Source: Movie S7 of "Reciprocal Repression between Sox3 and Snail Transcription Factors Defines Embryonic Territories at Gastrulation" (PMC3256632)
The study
The authors electroporate expression plasmids into cultured early chick embryos and ask how the transcription factors Snail2 and Sox3 influence the behaviour of epiblast cells at gastrulation. The primitive streak is the midline structure where some epiblast cells normally leave the surface layer and move inside the embryo.

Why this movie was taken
It is one of a set comparing GFP alone with GFP plus different Snail2 or Sox3 constructs. Here stage HH2 embryos received GFP plus a dominant-negative Snail2 (DN-Snail2) on the left side of the epiblast; the right side was not electroporated. Green is GFP, marking electroporated cells; unlabelled cells are not visible. It is a single-panel confocal time-lapse of a live embryo at 38°C, with no cell tracks drawn. Filming began 6 h after electroporation, at stage HH3+, and lasted 8 h, with one image every 10 min. No scale bar, clock or label is visible in the frames supplied, and the streak and midline are not marked.

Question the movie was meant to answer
When Snail2 function is interfered with, how do the labelled cells move over time, and how do they behave in relation to the primitive streak?

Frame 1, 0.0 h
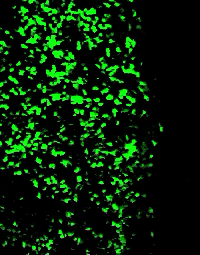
The epiblast of this chick embryo is a single-layered epithelium, seen here around mid-gastrulation (HH3+). In normal embryos, epiblast cells on each side move toward the midline streak. There, many break through the basement membrane, loosen their epithelial junctions and ingress as mesoderm and endoderm, while others stay at the surface and contribute to ectoderm, including neural tissue. Snail2 is a transcriptional repressor that promotes this epithelial-to-mesenchymal transition, whereas Sox3 is associated with cells that remain epiblast. DN-Snail2 should interfere with repression of Snail target genes, possibly including those of related Snail proteins. The test is whether expressing cells can still travel medially, and whether they enter the streak or stop beside it.

Six hours after electroporation, GFP is already made by many cells across the left epiblast. They form a mosaic of single cells and small clusters, and the dark gaps between them probably hold unlabelled neighbours rather than empty space. Labelled cells thin out toward the unelectroporated side, with only a few at the medial fringe. That fringe probably lies near the streak, but it may simply mark the limit of electroporation. One frame cannot show movement or depth, so whether any cell has ingressed remains open; this distribution is the baseline.

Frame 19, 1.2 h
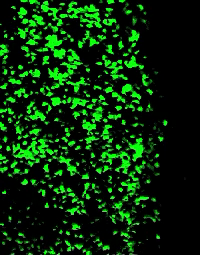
The DN-Snail2 epiblast is already moving medially, so interfering with Snail2 has not blocked travel toward the presumed streak. The motion is steady, and recognisable clusters mostly keep their neighbours as they shift, which suggests that an epithelial sheet is being carried and deformed rather than that cells are crawling independently.

The flow differs by region. Lateral cells in the lower half slide both medially and downward, a dense medial cluster goes almost straight toward the midline, and medial cells higher up drift medially and upward. Upper lateral clusters barely move medially. Tissue is thus converging while spreading along the axis parallel to the presumed streak, probably through local cell rearrangement, as known from other chick epiblast studies, combined with pull from ingression at the streak.

The sparse fringe advances too, by roughly 60 to 95% of the distance covered by the dense cluster behind it, so the medial edge is still being carried inward and nothing is yet holding it. No labelled group crosses to the other side. Some clusters look brighter, perhaps from accumulating GFP or a change in focus. Ingression cannot be judged yet.

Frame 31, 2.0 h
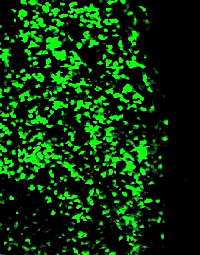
The DN-Snail2 epiblast keeps converging on the presumed streak, with lateral tissue catching up on medial tissue. In the lower half, lateral groups slide medially and downward about one and a half times as fast as the dense medial cluster moves, so the sheet narrows. The fringe beside and below that cluster still keeps pace with it. Only the foremost fringe cell, a little higher up, has slowed sharply, which may be the first sign of cells stopping at the streak. The sheet also lengthens along the presumed streak axis, because lower groups travel downward much farther than upper ones.

The earlier upward drift of upper medial cells has mostly faded, so axial spreading now comes mainly from the lower tissue. Clusters keep their broad order despite small shape changes, which fits cells moving while still attached in an epithelium; local intercalation is probable but not resolved here.

The dense medial cluster stays bright and intact, and no labelled population crosses the midline. Dim, blurred cells beside it could be weak expressers or cells lying deeper, so neither ingression nor a block to it is shown yet.

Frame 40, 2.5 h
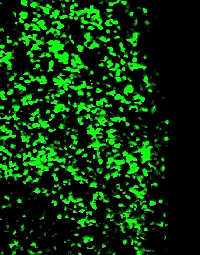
The DN-Snail2 epiblast keeps converging on the presumed streak, and tissue is now closing up behind a slower medial edge. The sparse lateral groups in the lower field travel medially fastest, the dense medial cluster moves about half as far, and most fringe cells beside it advance less still, so the gap between cluster and fringe narrows. Slowing near the midline could mean that labelled cells are stopping beside the streak, but sheet flow that weakens medially would look the same.

Upper lateral clusters now drift downward as well as slightly medially, though lower tissue still moves farther down. Axial stretching therefore continues; part of the shared downward movement could be whole-embryo drift.

Clusters still keep their neighbours, consistent with cells remaining attached in an epithelium. The dense medial cluster neither disperses nor fades, and no labelled population crosses the midline, but it has not clearly reached the streak, so its ability to ingress is still untested.

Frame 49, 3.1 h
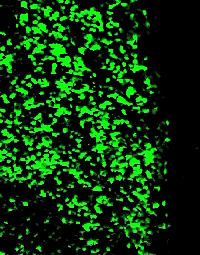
The DN-Snail2 epiblast keeps converging on the presumed streak, and lateral tissue is compressing against a medial fringe that is stopping first in its upper part. In the lower field, lateral groups still travel medially fastest, those nearer the midline move roughly three-quarters as far, and the dense medial cluster less again. The foremost fringe cells, level with and just above that cluster, shift only a little, whereas fringe cells lower down still advance almost as far as the cluster. The upper fringe was also the part that slowed first. Such a medial limit strengthens the idea that labelled cells stop beside the streak, although weakening medial flow, or loss of GFP cells that leave the focal layer there, could also hold the boundary in place.

Axial stretching has eased: upper clusters now move downward almost as far as lower ones, so much of that motion is shared, perhaps whole-embryo drift. Cluster shapes distort slightly but neighbours stay together, consistent with epithelial attachment. The dense cluster remains intact; the few isolated faint specks beyond the fringe do not form a stream crossing the midline.

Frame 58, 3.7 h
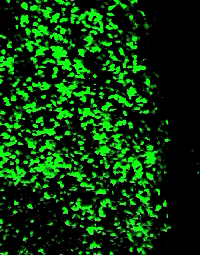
The DN-Snail2 epiblast keeps flowing toward the presumed streak while its medial border holds still. Lateral and central groups in the lower field move medially and downward, the dense medial cluster advances less than half as far, and the fringe beside it hardly moves. Upper medial clusters are also almost stationary, so the downward flow is not simply whole-embryo drift, as I suggested earlier; the tissue is shearing past a nearly fixed medial zone.

A few faint specks beyond the fringe drift the opposite way, toward the labelled side. They are probably stray labelled cells in the right epiblast converging on the same midline, rather than left-side cells that crossed it. If so, the streak lies in the dark strip between them and the fringe.

A border that stays put as cells pack behind it fits arrest beside the streak, but loss of ingressing cells from focus could also maintain it. The dense cluster persists, with its neighbours still together.

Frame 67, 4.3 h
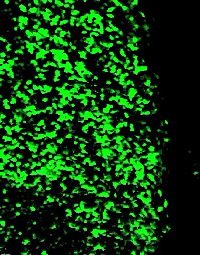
The DN-Snail2 epiblast continues its convergence, somewhat more slowly, with no sign of a breakthrough at the midline. Lower lateral and central groups move medially and downward about a quarter less far than over the preceding equal interval, and a cluster low in the medial field moves with them. The dense medial cluster travels roughly 60% as far, and the fringe beside it stays almost in place, so the space between them closes further.

The specks on the far side again drift toward the labelled side. That strengthens the reading of two sheets converging on a streak in the dark strip between them, with the labelled cells held at its near edge.

Upper lateral clusters move mainly downward, and the uppermost even edge slightly away from the midline. With the lower medial sweep, this gives a curved flow, perhaps a remnant of the large rotational epiblast movements known in earlier chick embryos.

Cluster neighbours remain together and the dense cluster has not dimmed, consistent with cells staying epithelial. Without depth information, ingression of fringe cells cannot be excluded.

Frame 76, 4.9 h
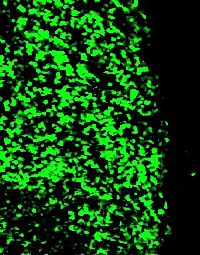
The DN-Snail2 epiblast is still delivering cells toward the presumed streak, but its leading cells remain at the same border. The dense medial cluster now advances as far as the central groups behind it, and tissue low in the medial field moves medially and downward at a similar rate. The foremost fringe barely shifts, so the dense cluster has almost closed up on the border. Some neighbouring labelled groups now abut, consistent with crowding, local intercalation or rising GFP, and a gap within the medial tissue has widened as the groups deform.

The specks on the opposite side approach at about the pace of the central labelled groups. In the GFP-only embryo of this set, labelled cells on the far side move away from the streak, as ingressed mesoderm should, so this direction argues against these specks being left-side cells that ingressed and crossed. Nor does any labelled stream run laterally beneath the medial flow, even among dim cells; the slight outward drift of the uppermost clusters looks like sheet motion. Both observations favour retention in the epiblast, although deeper cells could be out of focus.

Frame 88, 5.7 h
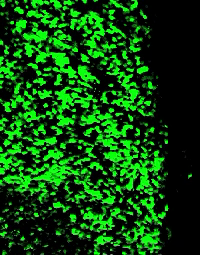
The DN-Snail2 epiblast still converges, but tissue nearing the border is now turning to slide along it rather than pushing through. Central groups move clearly medially, whereas the dense medial cluster, almost against the border, shifts more downward than inward. Tissue low in the medial field also moves mostly downward. The fringe holds its medial position but slips downward as well, so the border itself is being carried along the streak axis.

Upper medial cells barely move, so the medial tissue is stretching parallel to the presumed streak. Probably cells that are crowded from behind but remain attached, and do not leave the sheet in large numbers, exchange neighbours and spread axially. A downward pull from other tissue would look similar.

The far-side speck again approaches at nearly the pace of the central groups, narrowing the dark strip. No labelled stream enters that strip, and the dense cluster persists, favouring retention in the epiblast. A few low fringe cells have dimmed; they may have moved deeper or out of focus, so individual ingression remains possible.

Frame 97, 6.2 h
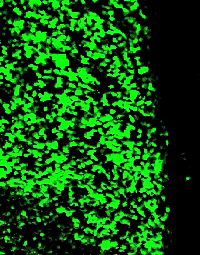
The DN-Snail2 epiblast feeds cells toward the presumed streak faster than before, and the labelled cells already there still show no collective entry. Lower lateral tissue speeds up to nearly twice its previous rate, mostly downward, and lower central groups also slide medially and downward. Tissue low in the medial field goes down somewhat more than medially, while the dense medial cluster moves mostly down along the border. The fringe shifts only slightly and upper medial cells stay nearly still, so convergence is still being diverted into axial stretching. The uppermost lateral clusters edge outward again, preserving the curved flow.

The persistent unlabelled gaps travel with the labelled groups around them, deforming but not filling in. Labelled and unlabelled cells are therefore probably carried together as one attached sheet, with only limited mixing.

The far-side speck drifts medially and downward, consistent with convergence from the right epiblast. A faint ring-like patch at the low fringe fades over this interval. It could be a few cells ingressing, dying or leaving focus, so retention describes the population rather than every labelled cell.

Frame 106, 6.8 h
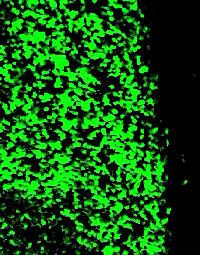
The DN-Snail2 epiblast keeps converging, and individual cells now show that its medial border is held largely by cells staying there. Two recognisable fringe cells, one beside the dense medial cluster and one lower down, remain bright and move little through the interval. This weakens, for those cells at least, the alternative that the border is a steady balance of arrival and loss by ingression. Behind them, lower lateral tissue turns more medially than before, lower central groups still slide medially and downward, and the lowest medial tissue goes mainly downward. The dense cluster creeps inward and downward by similar small amounts. Upper medial tissue is almost stationary, while the uppermost lateral clusters continue to edge outward.

On the far side, a second, higher speck also moves medially, further supporting convergence of the right epiblast. A faint pair closest to the midline moves mostly downward, so flow may turn axially there too; slowing beside the streak may therefore partly reflect tissue mechanics rather than Snail2 interference alone. No labelled group enters the dark strip, though cells below the focal plane would be missed.

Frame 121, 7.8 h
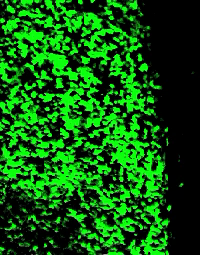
The DN-Snail2 epiblast is still converging as filming ends, and its leading cells remain beside the presumed streak. Lower lateral groups move medially about twice as far as most central groups ahead of them, with less downward motion than before, while the dense cluster has almost stopped. Upper medial, central and border tissue all edge slightly upward together, perhaps shared drift. Low medial groups still creep downward, so axial spreading continues more weakly. The uppermost lateral clusters again drift outward, preserving the curved flow.

The recognisable fringe cells stay bright and shift only slightly along the border, extending the evidence that they are retained. Far-side specks keep approaching, so the dark strip narrows further with no labelled stream entering it.

Over the recording, then, these cells travel medially yet do not enter the midline as a population. In the GFP-only embryo of this set, most tracked cells reach the streak and turn back laterally as they leave the surface; no such reversal at the border is seen here. An intact basement membrane or persistent adhesion may hold DN-Snail2 cells at the surface, but neither is visible, and loss of cadherin protein does not mark the onset of chick ingression in other work (PMC7511600). Single ingressing cells or deeper ones could be missed.

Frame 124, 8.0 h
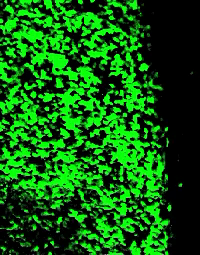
The DN-Snail2 epiblast is still flowing toward the presumed streak in this last step, so its leading cells have not stopped because convergence ended. Lower lateral groups shift medially two to three times as far as the central groups ahead of them, while the recognisable fringe cells stay bright and almost fixed. The far-side specks also move a little closer, and no labelled group enters the strip between.

The lateral flow is now almost purely medial, with little movement along the streak axis over this short step. Tissue arriving from the side is therefore being compressed against slower tissue near the border. Crowding within an attached sheet, perhaps relieved by local intercalation, is the probable result, but one step is too short to show neighbour exchange.

The movie thus separates two behaviours: DN-Snail2 cells can be carried to the midline region, but as a population they remain beside it. That fits a failure of ingression rather than of medial travel, as does the contrast with the GFP-only embryo, where cells turn away after reaching the streak. Evidence of depth is still missing.

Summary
In gastrulating chick epiblast, an attached epithelial sheet carries cells toward the streak, where some normally undergo EMT and ingress. Ingression requires cells to change their junctions and cross the basement membrane; Snail2 is thought to promote EMT, and DN-Snail2 should oppose it. In this movie, the DN-Snail2 epiblast was already converging medially by 1.2 h, fringe included, while spreading strongly along the streak axis; clusters largely kept their neighbours. Lower lateral tissue generally moved fastest. The fringe stopped progressively, its upper part slowing first at about 2 h and most of it by 3.7 h, while tissue packed up behind. By 4.9 h a dense medial cluster had almost closed up on it. From 5.7 h cluster and fringe slid mostly along the border, and axial spreading, weak since about 2.5 h, rose again, probably by local intercalation. Recognisable fringe cells stayed bright and nearly fixed to the end. Stray labelled cells on the far side approached the same strip. Convergence continued throughout, and no labelled group crossed. Retained adhesion or basement membrane may have held the cells at the surface, but neither was imaged.

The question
DN-Snail2 cells move medially as a cohesive sheet, then accumulate beside the streak without entering it as a population. The frames at 0.0, 2.5 and 4.3 h show the dense cluster advancing while the fringe slows and stops; those at 6.2 and 8.0 h show a packed border and an adjacent strip that no labelled group enters. The tracked version of this embryo draws the streak along the fringe's upper part and just beyond its lower part; three of its four tracks flatten just short of that line, the fourth is still approaching, and none turns back. In the GFP-only embryo, three of four tracked cells turn back laterally near the streak, and labelled cells on the far side move away from it. Medial travel and population-level arrest are therefore clear, and the contrast supports an effect of DN-Snail2. Failure of ingression is still inferred, because depth is not resolved, a few fringe cells faded, and each condition is one embryo. In other work, lowering Snail2 protein with a morpholino did not stop EMT in chick (PMC4838233), so the requirement is disputed. The movie does not test Sox3.

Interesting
The lower medial border changes from ragged at 0.0 h to nearly straight at 8.0 h, its irregularity falling about threefold, and some cells there lie elongated along it. The streak edge may be a mechanical barrier to cells that cannot undergo EMT. The straightening is clear, the cause speculative; membrane and laminin imaging with laser cuts would test it.

Labelled cells occupy more of the border over time: between 4.3 and 8.0 h their share of the border strip rises about 2.4-fold, against 1.5-fold in the tissue behind, so accumulating GFP alone is unlikely to explain it. Unlabelled neighbours may ingress and leave DN-Snail2 cells behind, although crowding could give the same picture. I am unsure; a second marker in all cells, with sections, would show whether neighbours leave.

Lower medial tissue shears past upper medial tissue that is nearly stationary for much of the movie, while from about 4 h the uppermost lateral clusters drift outward. This curved flow could reflect regional differences in streak pull or a remnant of earlier rotational movements. The pattern is fairly certain, its cause not; wide-field velocity maps of control and DN-Snail2 embryos, with the streak marked, would separate these.

